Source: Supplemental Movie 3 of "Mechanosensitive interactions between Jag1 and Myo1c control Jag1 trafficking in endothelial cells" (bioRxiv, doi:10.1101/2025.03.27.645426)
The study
The authors expose cultured human umbilical vein endothelial cells (HUVECs) to fluid shear stress and ask how the Notch ligand Jagged1 (Jag1), a surface membrane protein, is distributed and trafficked, and which proteins lie close to it.

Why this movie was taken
It is one of three live recordings under shear (Movies 1-3), to be compared with static recordings (Movies 4-5). HUVECs transduced with lentiviral Jag1-eGFP were grown on collagen IV in a parallel-plate flow channel. The single grey channel is Jag1-eGFP (brighter means more tagged Jag1); no other structure is marked. Widefield microscope, 40x air objective, 2 s exposure, one panel. Flow appears to run from top to bottom of the image, according to the supplement. Shear was raised in 4 steps over 4 h to 1.8 Pa. The paper states one image every 4 min; with about 230 frames this would be roughly 15 h, but the printed clock runs from 0:00 to 1:27 without a unit, so real time is unsure. Scale bar 20 µm.

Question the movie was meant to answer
Does the distribution of Jag1-eGFP within the cells, or the behaviour of the cells, change over time under flow, and if so where and how?

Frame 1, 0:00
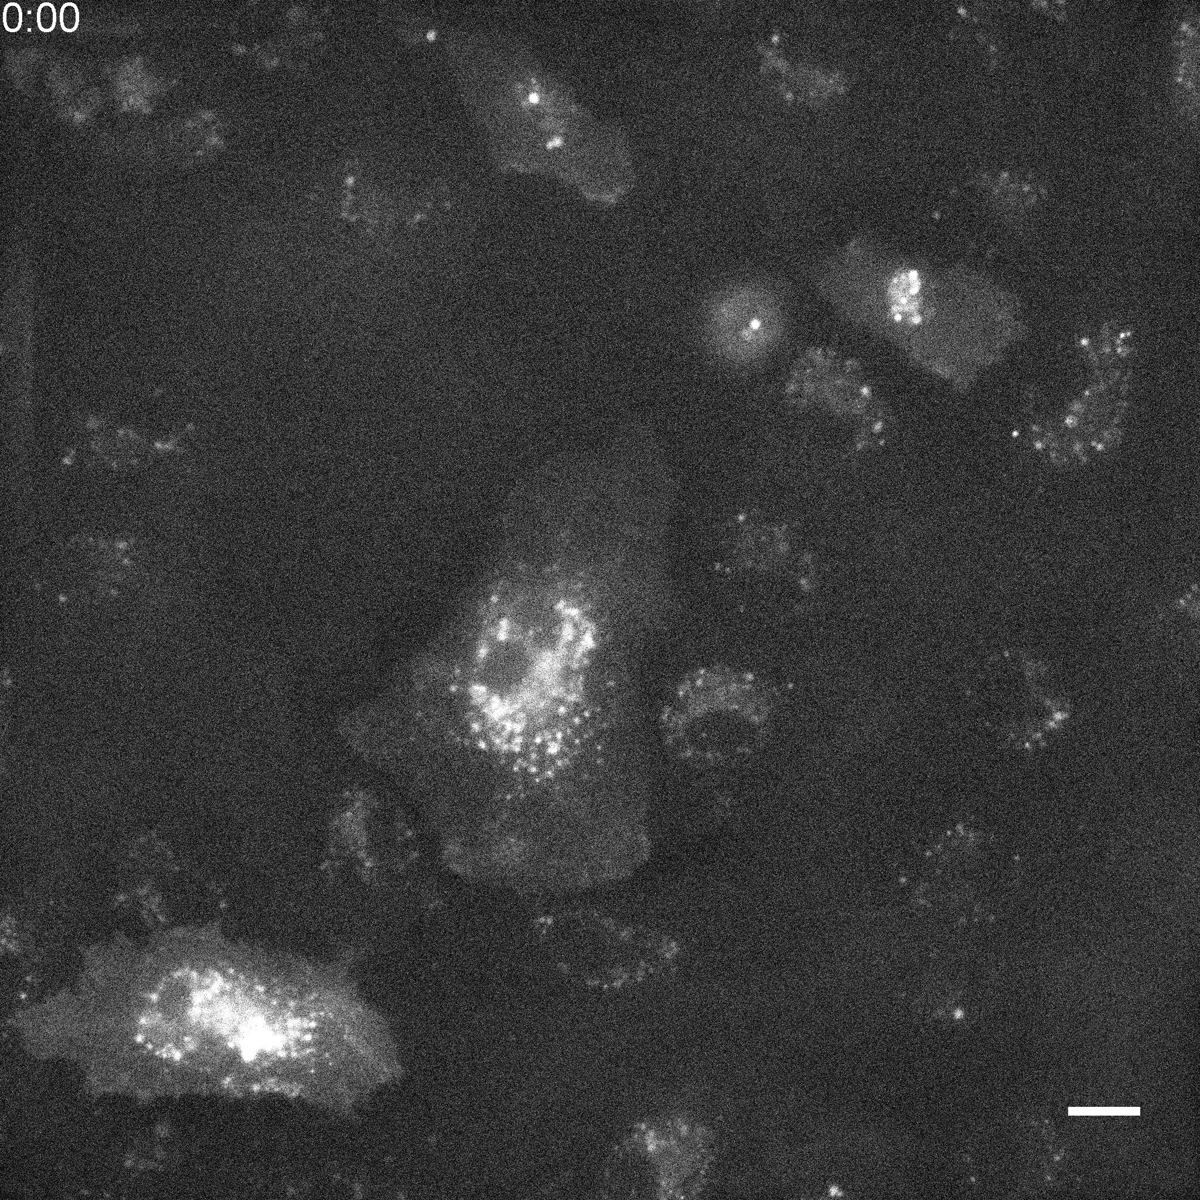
These endothelial cells line vessels, sense the drag of blood and signal to neighbours through Notch. Jag1 on one cell binds Notch on the next. In other systems, the sending cell's endocytosis of the ligand supplies the pull that opens Notch for cleavage [PMC11887331], so Jag1 moves continually between secretory pathway, surface, endosomes and lysosomes. The experiment asks whether shear shifts that balance or gives it a direction along the flow axis.

At the start, most detectable Jag1-eGFP is inside the cells. In the two strongest expressers, dense vesicles crowd around the nuclear region, probably Golgi plus endosomes and lysosomes, while a faint veil reaching the cell margin probably includes surface Jag1; widefield imaging cannot separate membrane from cytoplasm. The central cell shows one clear dark oval and a fainter second one, so it may be binucleate. Many neighbours show only weak perinuclear puncta, from low expression or perhaps lysosomal autofluorescence, and their outlines are invisible, so the monolayer is probably fuller than it looks.

No cell shows a strong Jag1 cap at one end. The central cell has more scattered vesicles on the downstream side of its nuclear region and a slightly brighter downstream margin, a baseline to remember. The cells' long axes point in different directions, so they share no flow alignment yet. One rounded, blurred cell may be loosely attached or entering division.

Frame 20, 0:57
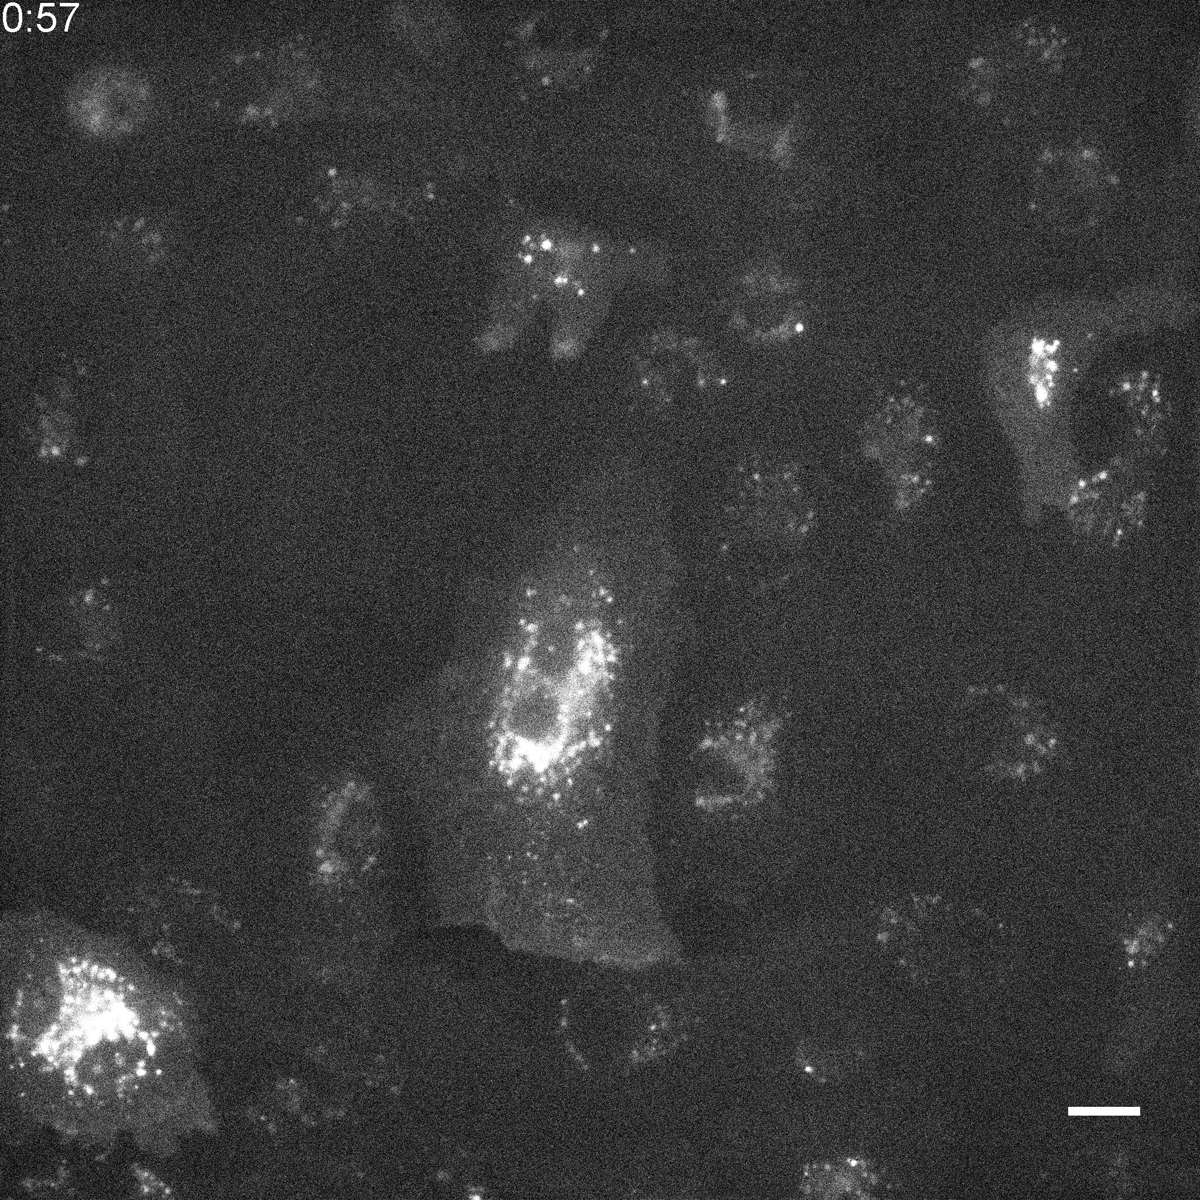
The endothelial cells already move mostly downstream, while remodelling and partly turning along the flow. Neighbours with trackable vesicles shift downstream about four times as often as upstream. The uppermost bright cell carries its vesicles about 40 µm downstream and forks into two leading lobes, and the upper-right one lengthens along the flow around a neighbour. The central cell pushes its downstream edge forward about 20 µm while withdrawing a side projection. The bias is not universal: the lower-left cell crawls across the flow, stretches a tail, snaps it in and leaves faint strands, probably retraction fibres.

Jag1 stays mainly in perinuclear vesicles. In the central cell, fine puncta now dot the downstream sheet, and its veil is brighter there than upstream, perhaps from directed delivery, endocytosis or a thicker cell. The top cell's vesicles lie upstream, so vesicle polarity is not shared.

The rounded cell became two cells, supporting division. The central cell now shows two clear dark ovals, so it is probably binucleate.

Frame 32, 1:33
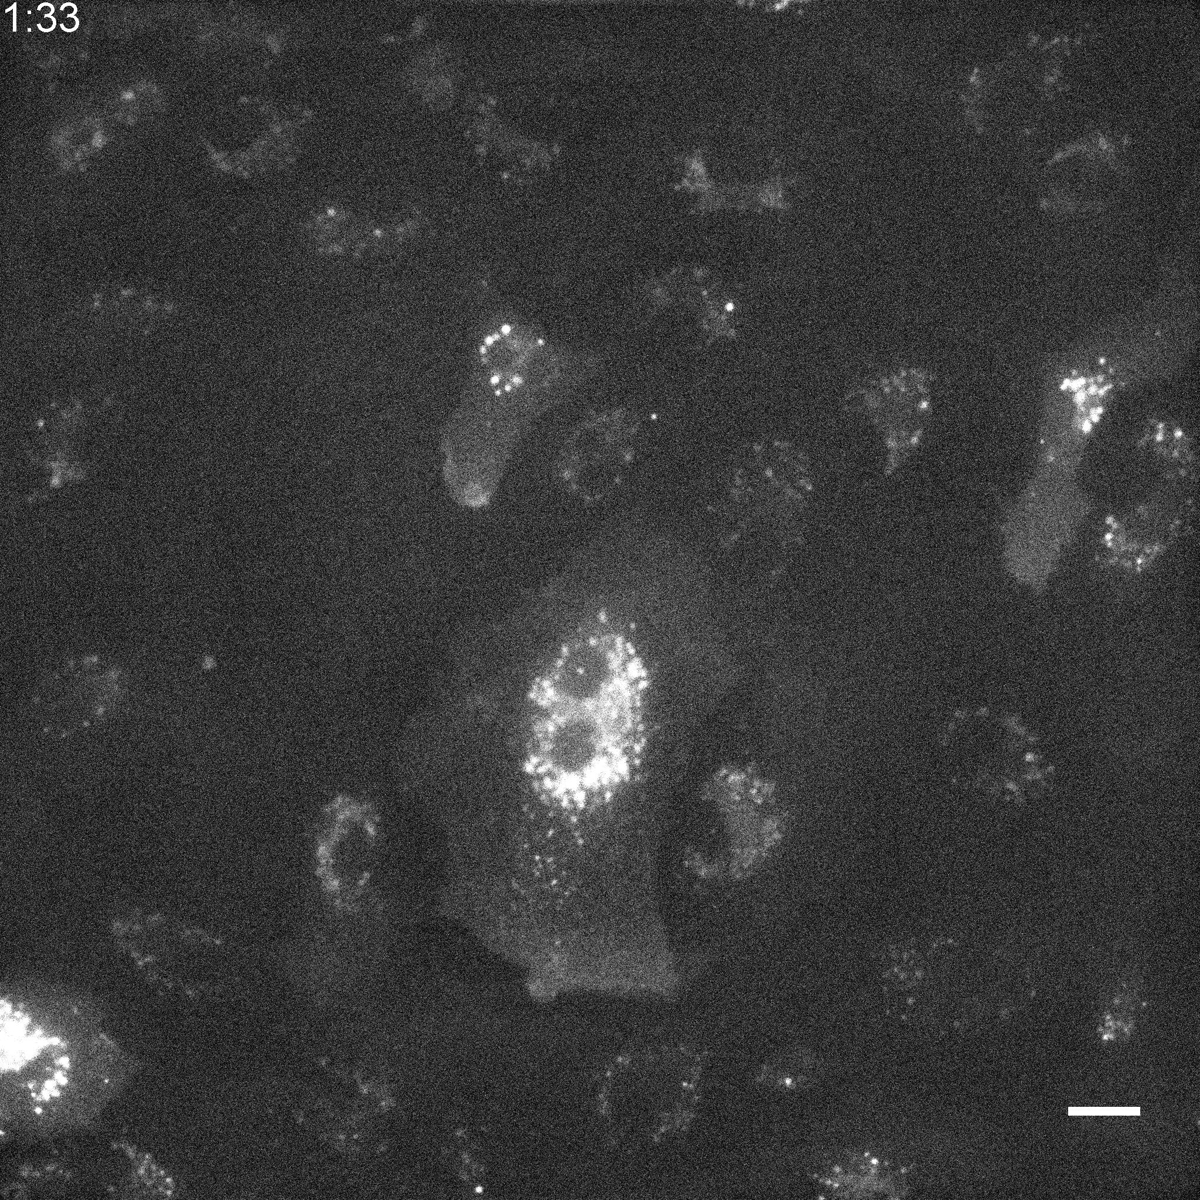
The downstream bias of these endothelial cells continues and strengthens slightly. The top cell merges its two lobes into one broad front early on, then narrows into a tongue and carries its vesicles about 30 µm along the flow. The upper-right cell extends a similar lobe past its neighbour. The central cell advances only about 8 µm, but its paired nuclei move with the edge and its upstream sheet draws in, so the whole body is translocating. Many dim neighbours shift downstream by different amounts and a few barely move, which argues against stage drift. The lower-left cell still crawls across the flow.

Jag1 is now brighter at the top cell's leading tip, from local delivery or retention, or simply a thick, ruffled front. Its vesicles ring a dark oval, probably the nucleus, so their upstream position may reflect a rear-set nucleus rather than reversed trafficking. The central cell's puncta still lie between nuclei and front, in transit either way.

A rounded upper-left cell resolves into two clusters, probably another division.

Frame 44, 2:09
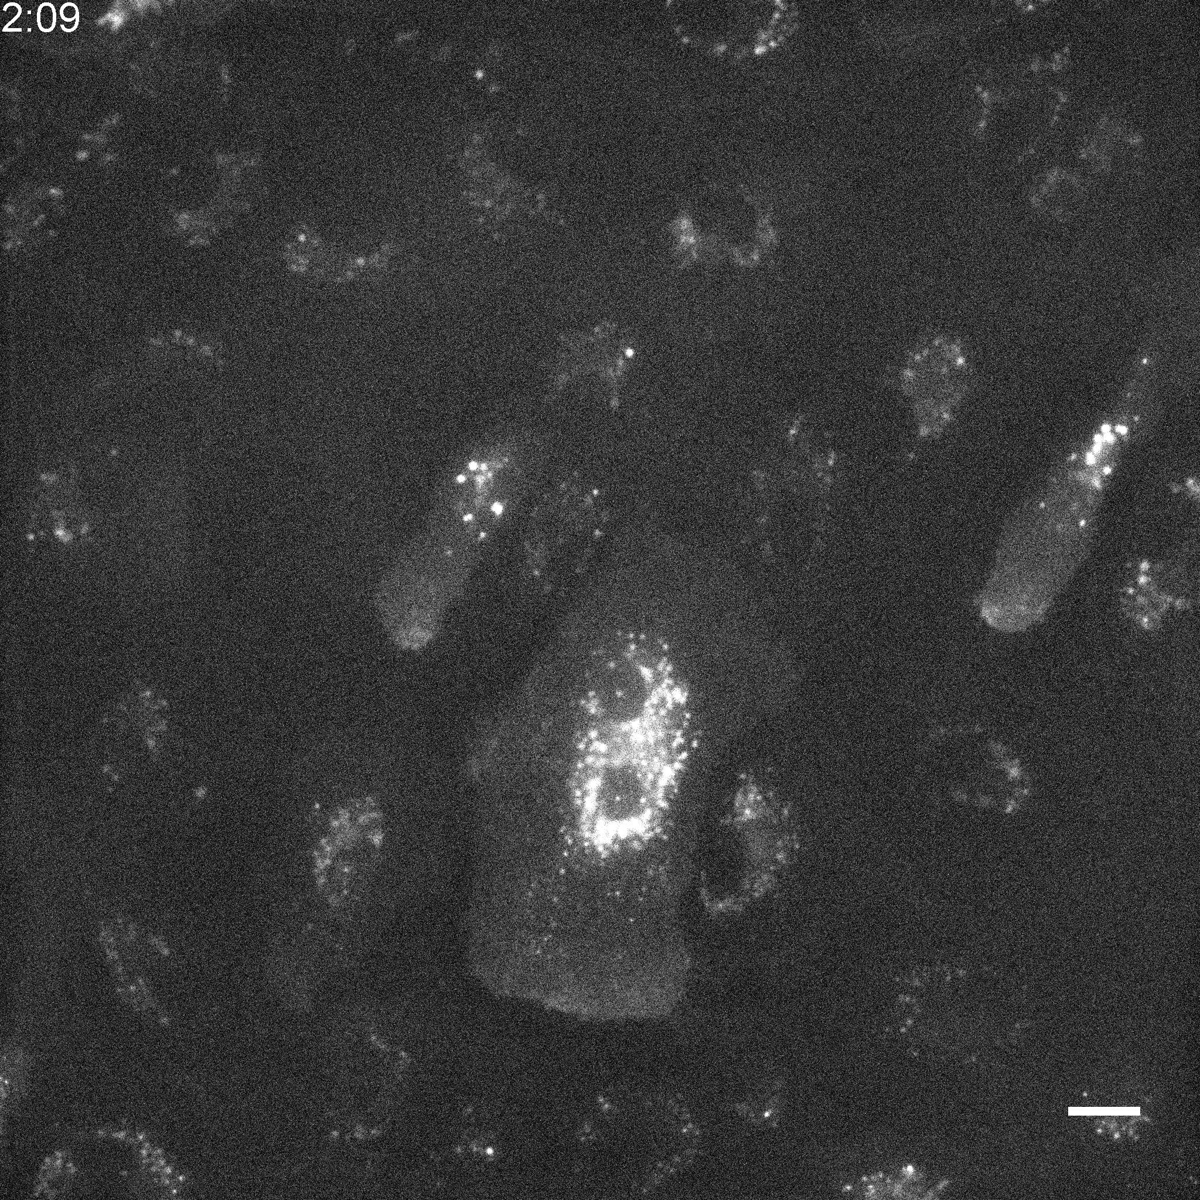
The two slender endothelial cells now share one migrating form: a smooth, Jag1-bright tip downstream, vesicles behind. The top cell keeps crawling with the flow, obliquely, carrying its tip about 44 µm and its vesicles about 37 µm. The upper-right cell's tip gains only about 12 µm while its rear narrows and its vesicles string out along the axis, so the body is catching up with the front. Its tip has also become bright. Because few vesicles reach either tip, that signal is more likely surface or folded membrane than a vesicle cluster. Polarised delivery, flow-driven drift within the membrane and simple ruffling all remain possible.

The central cell withdraws side projections and rounds its corners into one broad front, advancing about 8 µm. Most of its Jag1 stays around both nuclei, as sparse puncta spread through the sheet ahead.

The response remains uneven: one dim neighbour shifts slightly upstream, and the lower-left cell crosses the flow out of view.

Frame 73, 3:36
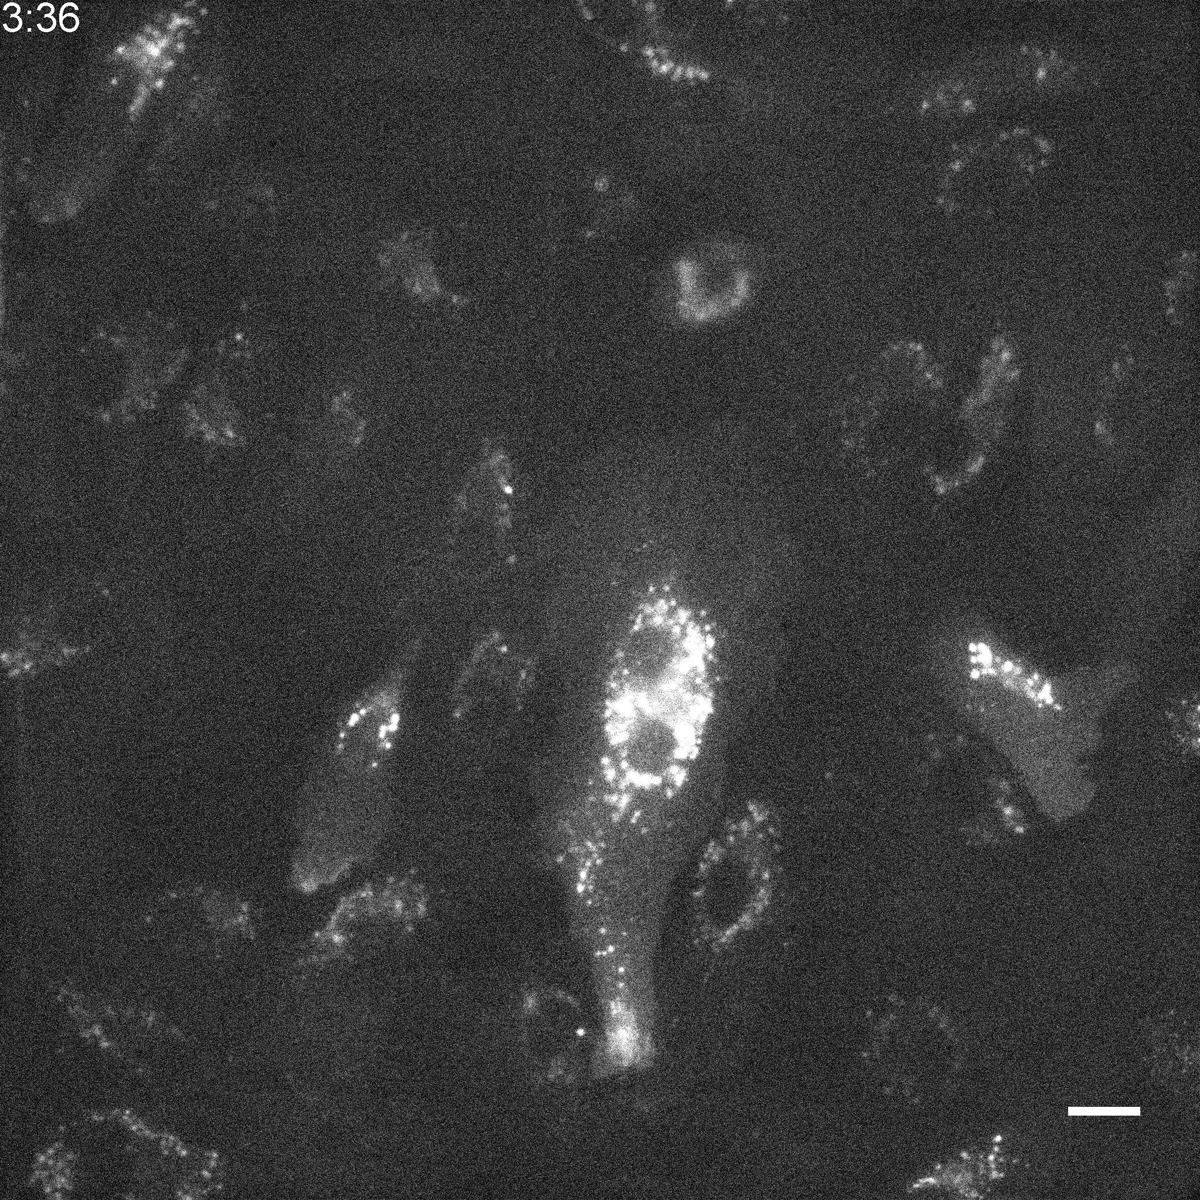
The central endothelial cell loads Jag1 into its downstream half while its body begins to move the other way. Jag1 brightens along the middle of the front from about 2:20, when the front is still some 40-50 µm wide. The front then collapses into a narrow process that extends about 18 µm, stalls and slips back slightly. As its area shrinks a little, the downstream half gains signal overall and its mean about doubles, so narrowing alone is a poor explanation. Vesicles line up along the process, which suggests net delivery, perhaps on microtubules, or retention of endocytosed ligand; a thicker cell and glow from the vesicle mass may add to it. Meanwhile, from about 2:30, both nuclei and the vesicle mass shift steadily 13-15 µm upstream and the faint upstream sheet spreads.

The left slender cell keeps its form and carries tip and vesicles about 70 µm. The right one travels comparably far but broadens, ruffles and turns; its bright tip thins to a rim and fades, so in this cell the signal follows front shape. Its vesicles gather in an upstream bar, like the vesicles behind the front in a cell entering at upper left. Rear-placed vesicles thus recur in the migrating cells.

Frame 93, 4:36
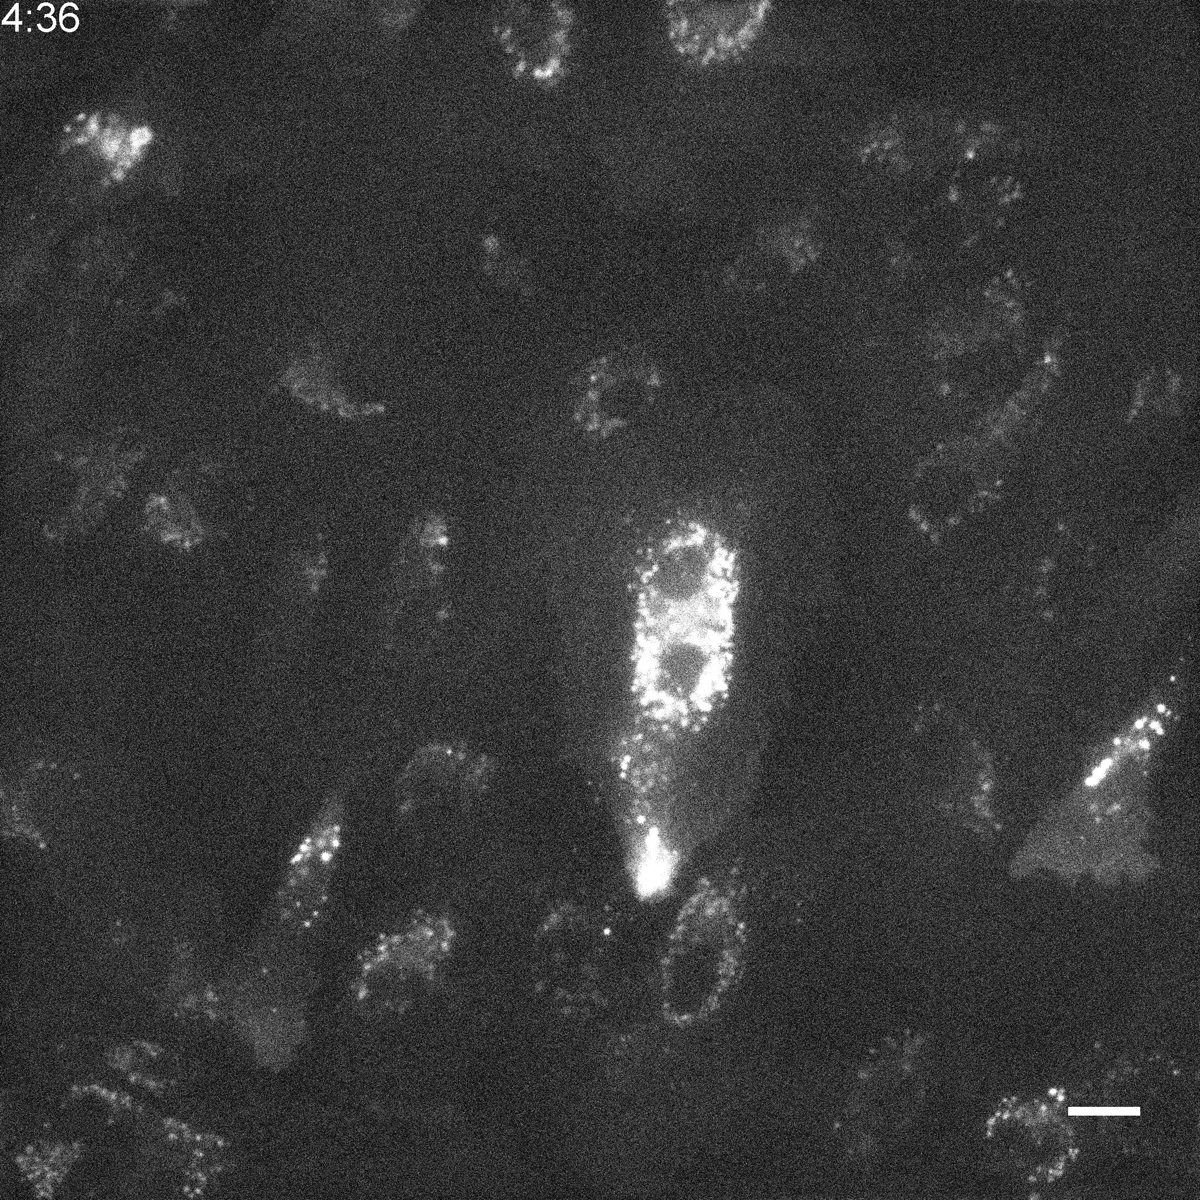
The central endothelial cell withdraws its downstream process while its body keeps shifting upstream. The process holds until about 4:00, then shortens steadily by about 47 µm, while both nuclei move about 21 µm upstream. Its faint upstream sheet, however, advances little, so this is tail withdrawal more than clear migration led by a new front. A thin strand briefly trailing the tip suggests a tail peeling off its last adhesions, probably under actomyosin contraction. As the tail shortens it thickens into an intense Jag1 bulb, yet the Jag1 signal summed over the downstream region does not rise. The bulb therefore reflects compaction of ligand already there, although rearward flow of surface Jag1 or local endocytosis could rearrange it.

The left slender cell moves its front about 50 µm downstream and its vesicles about 37 µm, so it lengthens. Its tip loses its bright rim as it spreads, tying that signal to front shape. The right cell turns and fans its ruffled front across the flow, its vesicle bar rotating with it but staying at the rear. Many dim neighbours still drift downstream, so shear biases direction without dictating it.

